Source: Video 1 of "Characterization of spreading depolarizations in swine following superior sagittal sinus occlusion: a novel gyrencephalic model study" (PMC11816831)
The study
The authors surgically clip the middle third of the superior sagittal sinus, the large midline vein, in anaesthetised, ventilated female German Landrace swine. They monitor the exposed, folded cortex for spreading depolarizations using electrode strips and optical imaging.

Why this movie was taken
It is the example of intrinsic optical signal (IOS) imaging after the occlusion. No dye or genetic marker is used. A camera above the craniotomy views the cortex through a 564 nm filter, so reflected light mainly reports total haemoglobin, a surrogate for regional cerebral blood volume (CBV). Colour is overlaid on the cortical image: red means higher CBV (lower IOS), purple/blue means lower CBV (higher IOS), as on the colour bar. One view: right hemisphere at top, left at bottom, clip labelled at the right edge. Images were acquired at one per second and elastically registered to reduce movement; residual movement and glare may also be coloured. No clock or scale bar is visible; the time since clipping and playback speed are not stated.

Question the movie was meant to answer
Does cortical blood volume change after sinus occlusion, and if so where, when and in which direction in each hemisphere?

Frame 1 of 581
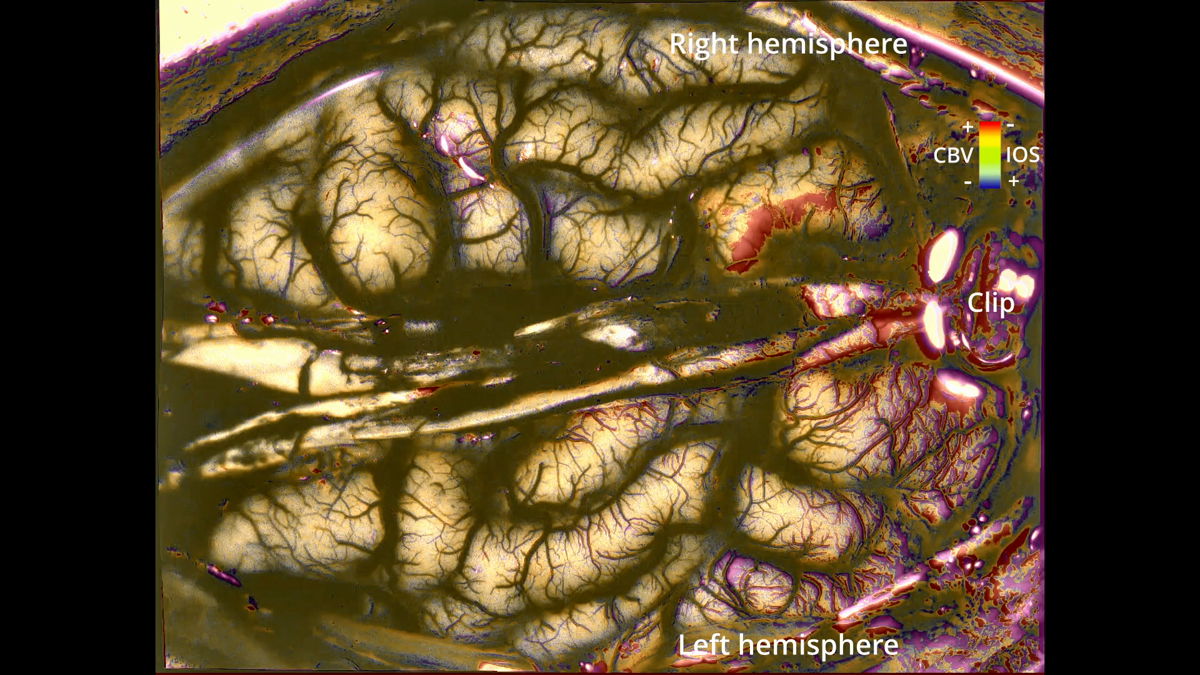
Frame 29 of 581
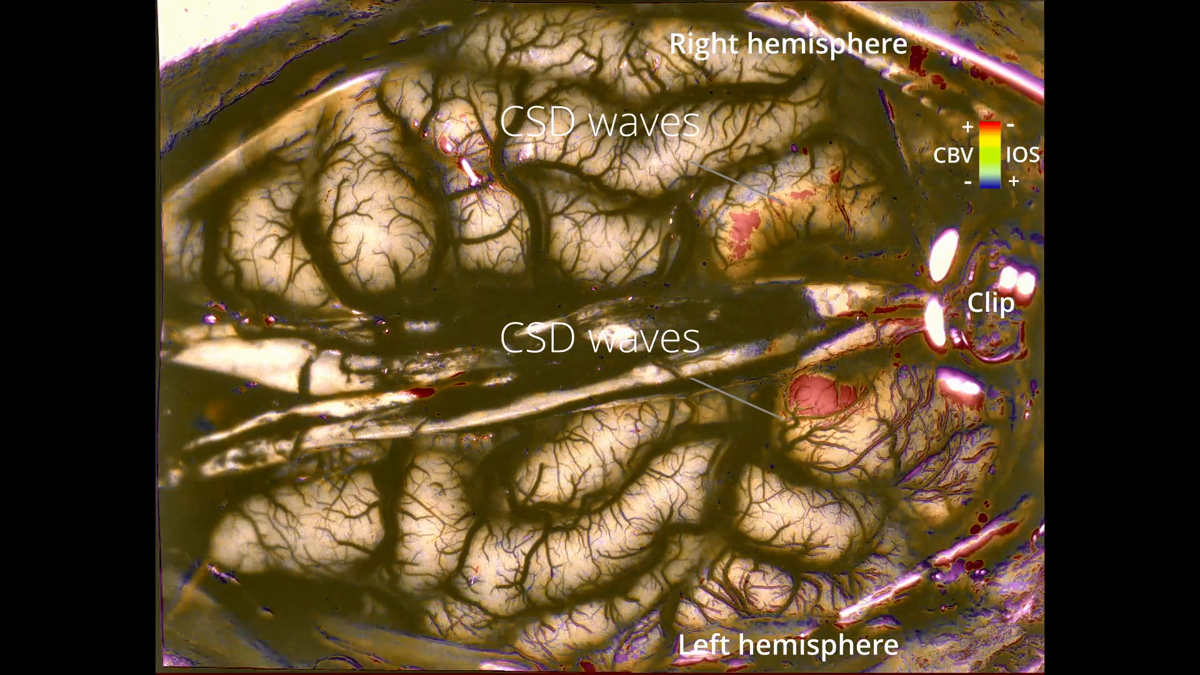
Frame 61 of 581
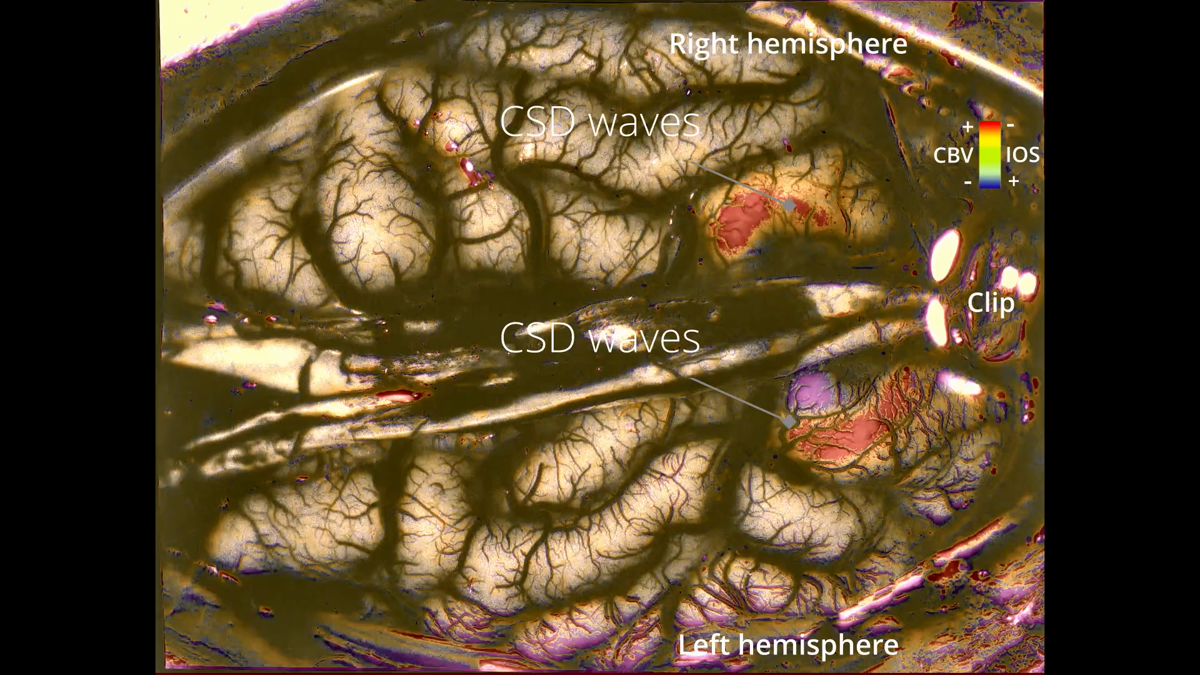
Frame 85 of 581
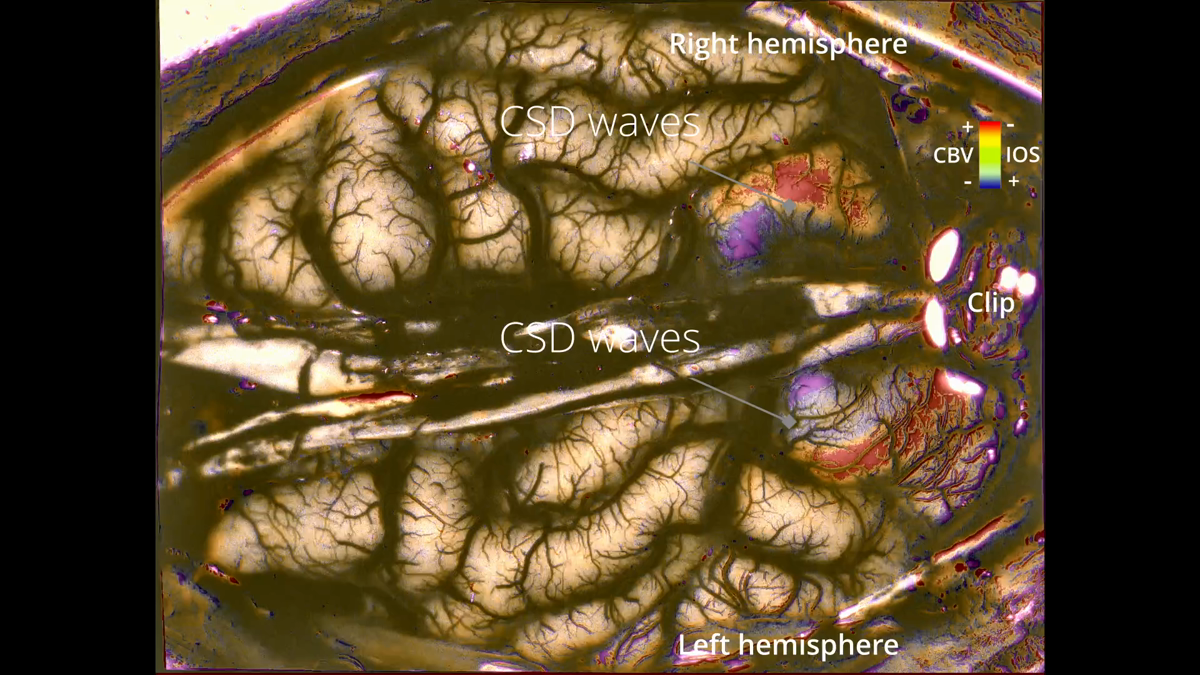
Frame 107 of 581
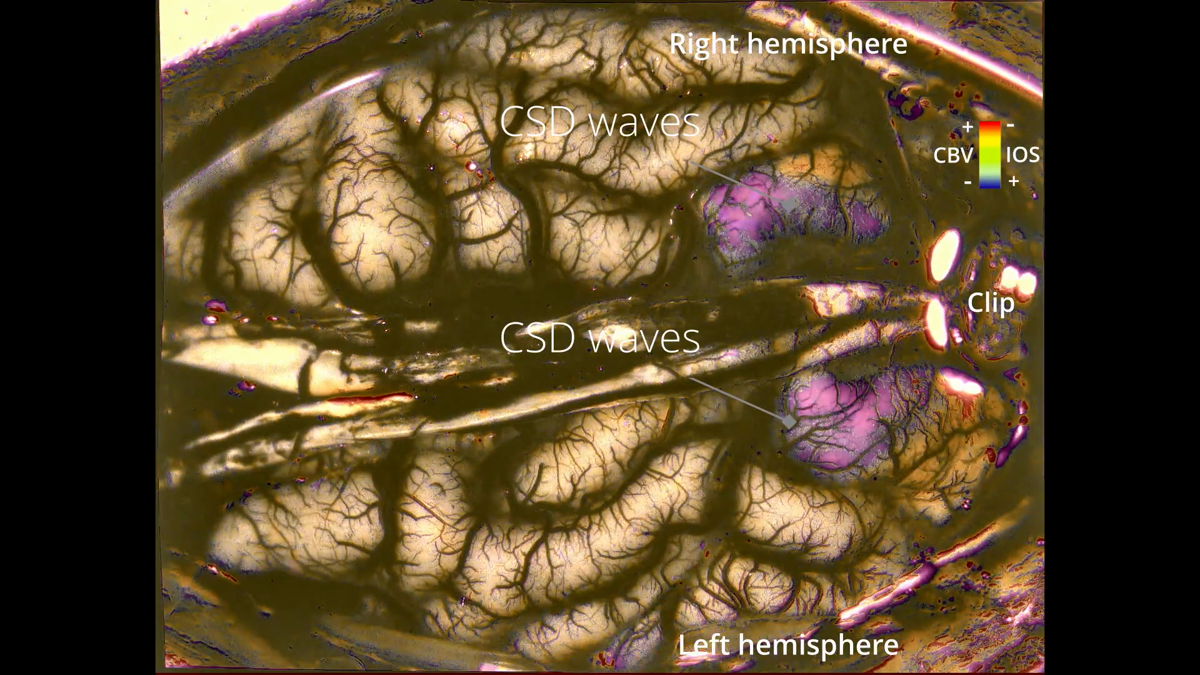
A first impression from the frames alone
The two hemispheres seem to ignite at mirror-image sites, and the waves then run toward the clip. Seen: on the left, hyperaemia starts as a small patch at the midline corner far from the clip (17-34), then moves laterally and toward the clip (50-107). On the right, low volume first appears at the matching midline, far-end corner (61-85) and follows the hyperaemia laterally and toward the clip. Inference: if the clip's mechanical injury had triggered the waves, fronts should start at the clip end. Matching sites away from it suggest a shared vulnerable zone, such as paired bridging-vein outlets or a boundary between collateral and stranded drainage. The right origin is less certain because hyperaemia is already present at frame 1.

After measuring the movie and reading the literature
First visible waves enter from the midline edge
After a pig's main midline brain vein was clipped, the blood-volume fronts that could be timed on both sides entered the gyrus nearest the clip from its midline edge, but the two entry points were not mirror images, the right side's first onset was not filmed, and the cause is untested.

What is missing comes first: no footage before frame 1, no sham clip, no angiography, and none of the other five analysed animals' optical recordings. The trigger is therefore untested.

A spreading depolarization is a slow wave of near-complete loss of membrane polarity, seen here through the blood-volume change it drags behind it. The first reader proposed that waves start at mirror-image corners of the gyri beside the clip and run toward the clip, arguing against clip injury.

The left side holds up. A patch appears at the midline corner away from the clip by frames 9-12 and expands. The red-to-purple crossing is radial around that corner (R2 0.92), and along the midline rim the front takes from frame 38 to 108 to reach the clip end.

The right side does not hold as written. At frame 1 red already spans the gyrus and low volume already sits at its clip end. The later, timed front is earliest along a broad middle stretch of the medial rim and reaches the far corner afterwards; the extreme clip-side end also reads somewhat early, with wide spread. The fitted starts differ by 45-50 pixels along the sinus and about 18 frames. Mirror sites: 0 of 1 bilateral animal. Front directions are 80-90 degrees from the direction to the clip, although on the left motion along the gyrus toward its clip end equals lateral motion. Later fronts run away from the clip.

The only other movie, from another pig, partly agrees: flow rises earlier medially and later at one end (R2 0.50), and oxygenated haemoglobin fills similarly. Its clip lies beside mid-gyrus, haemoglobin recovery runs lengthwise instead, and a strip beside the clip, orange from the start, has the earliest value.

So earliest timed arrival at the midline edge is seen in 3 of 3 hemispheres from 2 animals; a clean far-corner start in 1 of 3. Emergence from cortex hidden between the hemispheres is my inference, about even odds: the right fit lies beyond the visible edge, the left does not. Swine waves can involve cortex below the surface. Retraction, vein injury, congestion or a wave that began by the clip in hidden cortex all remain.

The paper gives a clip-site origin for the speckle animal and prints two stills of this movie without onset order. Vein-occlusion waves are known in mouse. My limited searches found no paired onset sites. What remains is a modest refinement of where the visible wave enters.

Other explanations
Rivals 1 and 3 concern where the wave starts; rival 2 concerns the trigger and can overlap with any of them.
1. Surface focus at a paired venous feature (bridging-vein outlet or drainage boundary), about 20%. For: one entry zone on each of two paired gyri near the sinus; left fit at the visible margin. Against: sites differ by 45-50 px and about 18 frames; no vein was identified and no angiography exists.
2. Mechanical or surgical trigger, about 35% as ultimate trigger. For: both waves are in clip-adjacent gyri; authors admit dura and bridging-vein manipulation and had no untreated control. Against: the left clip end is late; the authors cite control pigs without spontaneous waves and none recorded before clipping, but neither controls for the clip.
3. On the right, an earlier wave already under way from the clip side before frame 1, about 25%. For: purple at the clip-side medial end and a gyrus-long red band at frame 1, and early crossing again at x880-890. Against: the band fades rather than advances; glare rims also carry early colour, suggesting baseline settling.
4. Registration or colour artefact for the whole pattern, under 3%. Against: smooth directional fronts and almost no image shift.

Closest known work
PMC11816831 (source, opened): nearest. Same movie; states a clip-site origin for the speckle animal. What is left as new is only the within-gyrus arrival order: midline edge first, with unequal sites on the two sides. PMC5997957 (opened): thrombosis of one ascending cortical vein in mouse triggers spreading depression in 2 of 9; same venous trigger idea, but one small vein, no paired sites. PMC6572820 (passages opened): KCl-evoked waves in swine imaged to about 2-5 mm depth; shows that cortex below the surface takes part, but not venous and not bilateral (no contralateral activity in ECoG). PMC7393358 (not opened; abstract opening only): heterogeneous, non-concentric propagation shaped by vascular anatomy, KCl or light evoked. Searches for bilateral onset, bridging-vein occlusion and initiation sites gave no direct match.

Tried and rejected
Red-onset map on the right: unusable, red present from frame 1. Raw brightness as an independent check of blood volume: unusable, since the overlay changes all channels. Plane fit poorer than a radial source (R2 0.87 vs 0.92 left; 0.73 vs 0.84 right). Millimetre speeds: no scale or clock. A general 'runs toward the clip' rule: rejected, since later fronts (frames 345-520) start on the clip side of neighbouring gyri and run away from it (by eye). My earlier wording that motion is dominantly lateral on both sides: withdrawn for the left, where the two gradients are equal. Right-rim values at x890 and some at x790-840 have wide spread.

